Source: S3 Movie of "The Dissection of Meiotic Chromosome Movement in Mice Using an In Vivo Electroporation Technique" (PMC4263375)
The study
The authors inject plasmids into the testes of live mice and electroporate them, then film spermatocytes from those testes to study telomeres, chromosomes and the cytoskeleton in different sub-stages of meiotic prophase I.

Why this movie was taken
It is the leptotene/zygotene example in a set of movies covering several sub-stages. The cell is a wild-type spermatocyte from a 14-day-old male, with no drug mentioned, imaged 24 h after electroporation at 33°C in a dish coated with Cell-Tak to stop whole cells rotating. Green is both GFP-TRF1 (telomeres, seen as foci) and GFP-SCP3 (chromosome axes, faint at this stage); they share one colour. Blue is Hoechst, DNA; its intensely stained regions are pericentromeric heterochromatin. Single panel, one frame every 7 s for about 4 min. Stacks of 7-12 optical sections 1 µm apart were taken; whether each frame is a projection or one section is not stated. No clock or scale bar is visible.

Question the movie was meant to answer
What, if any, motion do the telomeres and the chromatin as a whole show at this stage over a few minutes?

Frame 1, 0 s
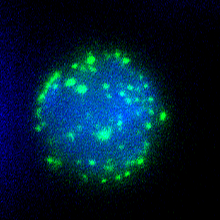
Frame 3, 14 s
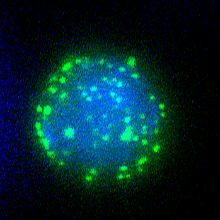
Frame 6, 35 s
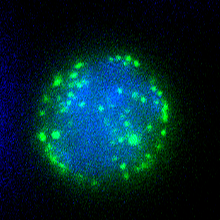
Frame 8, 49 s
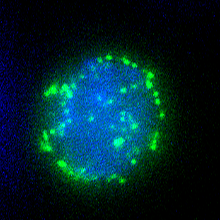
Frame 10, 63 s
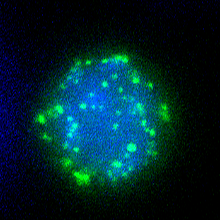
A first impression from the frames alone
The nucleus seems to orbit once, in the same direction as its spin. Seen, by eye from the extent of the rim foci: the outline's centre lies low and left at 0-49 s, right at 84-119 s, high at 140-175 s and low and left again by 217-224 s. The excursion is about a tenth of the nuclear radius and counterclockwise, and the outline leans roughly toward the heterochromatin row as that row goes round. Inference: the nucleus turns about a point off its geometric centre, or has a bulge on the row's side. An eccentric nucleus in a rotating whole cell, or a cell pivoting on an off-centre attachment, would do the same, so this bears on the main unresolved caveat. Passive rolling along the inside of a larger cavity would normally give an orbit opposite to the spin.

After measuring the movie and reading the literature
Spinning nucleus also drifts in a small circle
While the nucleus of one early-meiotic mouse sperm-precursor cell turned about once in four minutes, its centre also moved once round a circle about one micrometre wide in the same direction, but one cell and one loop cannot show that the spin causes the circling.

Spermatocyte nuclei in early meiotic prophase are turned by microtubule-dependent forces on telomeres, and the source paper reports rotation at this stage. Does the nucleus also travel, its centre circling in the direction of spin?

What could not be tested comes first. There is no membrane marker, only one turn, and no other opened movie makes a full turn. One test went against a tight link: the centre does not move faster when the nucleus spins faster (correlations 0.05 to -0.15).

The circling itself is real, in 1 of 1 cell. Four ways of finding the centre agree: low-left at first, right by 84-119 s, high at 140-175 s, low-left again by 217-238 s. The path spans 12-16 pixels, with a fitted radius 8-10% of the nuclear radius. Spin was 363-423 degrees counterclockwise; the orbit advanced 373-389 degrees. A point fixed in the turning body and circling a still pivot explains 65-86% of the centre's variance, the opposite sense almost nothing. Scrambled walks match this in 0-1%; three other cells' paths reach at most 36%. Rotating a real frame about its own centre makes no false orbit. A neighbouring cell's glow does not follow the nucleus in y or x, while controls would have shown it, so stage drift is unlikely.

The link between orbit and spin is weaker. Uniform circling fits slightly better than the measured spin. The second half of the movie predicts the first moderately, the first hardly predicts the second, though both beat a still centre. The orbit lags the heterochromatin row by roughly 10-90 degrees, and the row-side bulge is not shown. The circling repeats in 0 of 5 opened movies, an unfair test; S4 wandered as far or farther with 67-87 degrees of turn, and S9 jumped more, neither with a matched orbit. Chance wander remains a serious rival.

Does the whole cell turn? The halo has no edge. Its asymmetry does not turn with the nucleus, and in Fig 5C cytoplasm and MTOC stay while heterochromatin circles. The first could be optical; the second is another cell, whose nucleus by eye stays displaced to one side.

The paper prints these frames, but the passages read do not discuss centre motion, nor do Figs 3, 5 and 6 plot it. The nearest opened study translated and rotated mouse nuclei to measure spin and reported rotation only; a review notes that meiotic nuclei rotate, oscillate or translocate. What is left as new is one measured loop in one cell. Centre paths in S7, which shows the cell outline for ten minutes, are the obvious next test.

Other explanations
1) Independent wander of nucleus or cell that happened to make one counterclockwise loop (about 0.35). For: no speed-rate link; S4, S9 and S10 centres wander 11-30 px without an orbit; direction alone agrees half the time; the trajectory was picked by eye. Against: nulls 0-1%, surrogate paths at most 0.36.
2) Whole cell turning or pivoting on an off-centre attachment (about 0.12). For: no membrane marker; low-level halo contours move with the nucleus (slope 1.1-1.3 on DNA centre). Against: Cell-Tak; halo asymmetry does not turn with the body; Fig 5C. Not excluded.
3) Cytoplasmic flow or torque reaction swinging the nucleus in the spin's sense without a body-fixed pivot (about 0.06). For: it needs no rate-by-rate link. Against: nothing direct; untestable here.
4) Stage drift or image artefact (about 0.02). For: the neighbour is only a blurred glow. Against: it follows the nucleus in neither axis, with working controls; four estimators agree.
5) Rolling without slip inside a larger cavity: predicts the opposite sense; counter R2 at or below 0.06. Rejected.

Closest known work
Nearest opened: PMC6096571 (passages): mouse oocytes and spermatocytes in tissue, cumulative rotation plotted; oocytes turn for long in one direction, spermatocytes wiggle. Nuclei were translated in x,y and rotated to best correlation, but only rotation is reported in the passages read. Left as new here: a measured centre path with one turn in the sense of the spin, in 1 cell. PMC4263375 (source, passages): same rotation, no centre path. PMC9140367 (review, passages): meiotic nuclei rotate, oscillate or translocate within the cell; no coupled orbit and spin. Christophorou 2015 (Drosophila) and Parvinen & Soderstrom 1976 were met only as references, not read. Searches found no report of an orbit in phase with spin.

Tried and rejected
False orbit from rotating an irregular outline: rejected (0.03 px). Counter-rotating orbit: rejected. Stage drift: rejected in y and x, each with a moving-neighbour control; the first x registration was degenerate. Green halo as a cell outline: no sharp edge, signal falls smoothly from 97 at r=60 to 2 at r=102. Inner-foci rotation tracking hit search limits and was not used. Heterochromatin-row tracking jumped to opposite rows in several frames. Strict rate-by-rate coupling: not supported. S7 not opened; only its Fig 5C panels were inspected by eye.

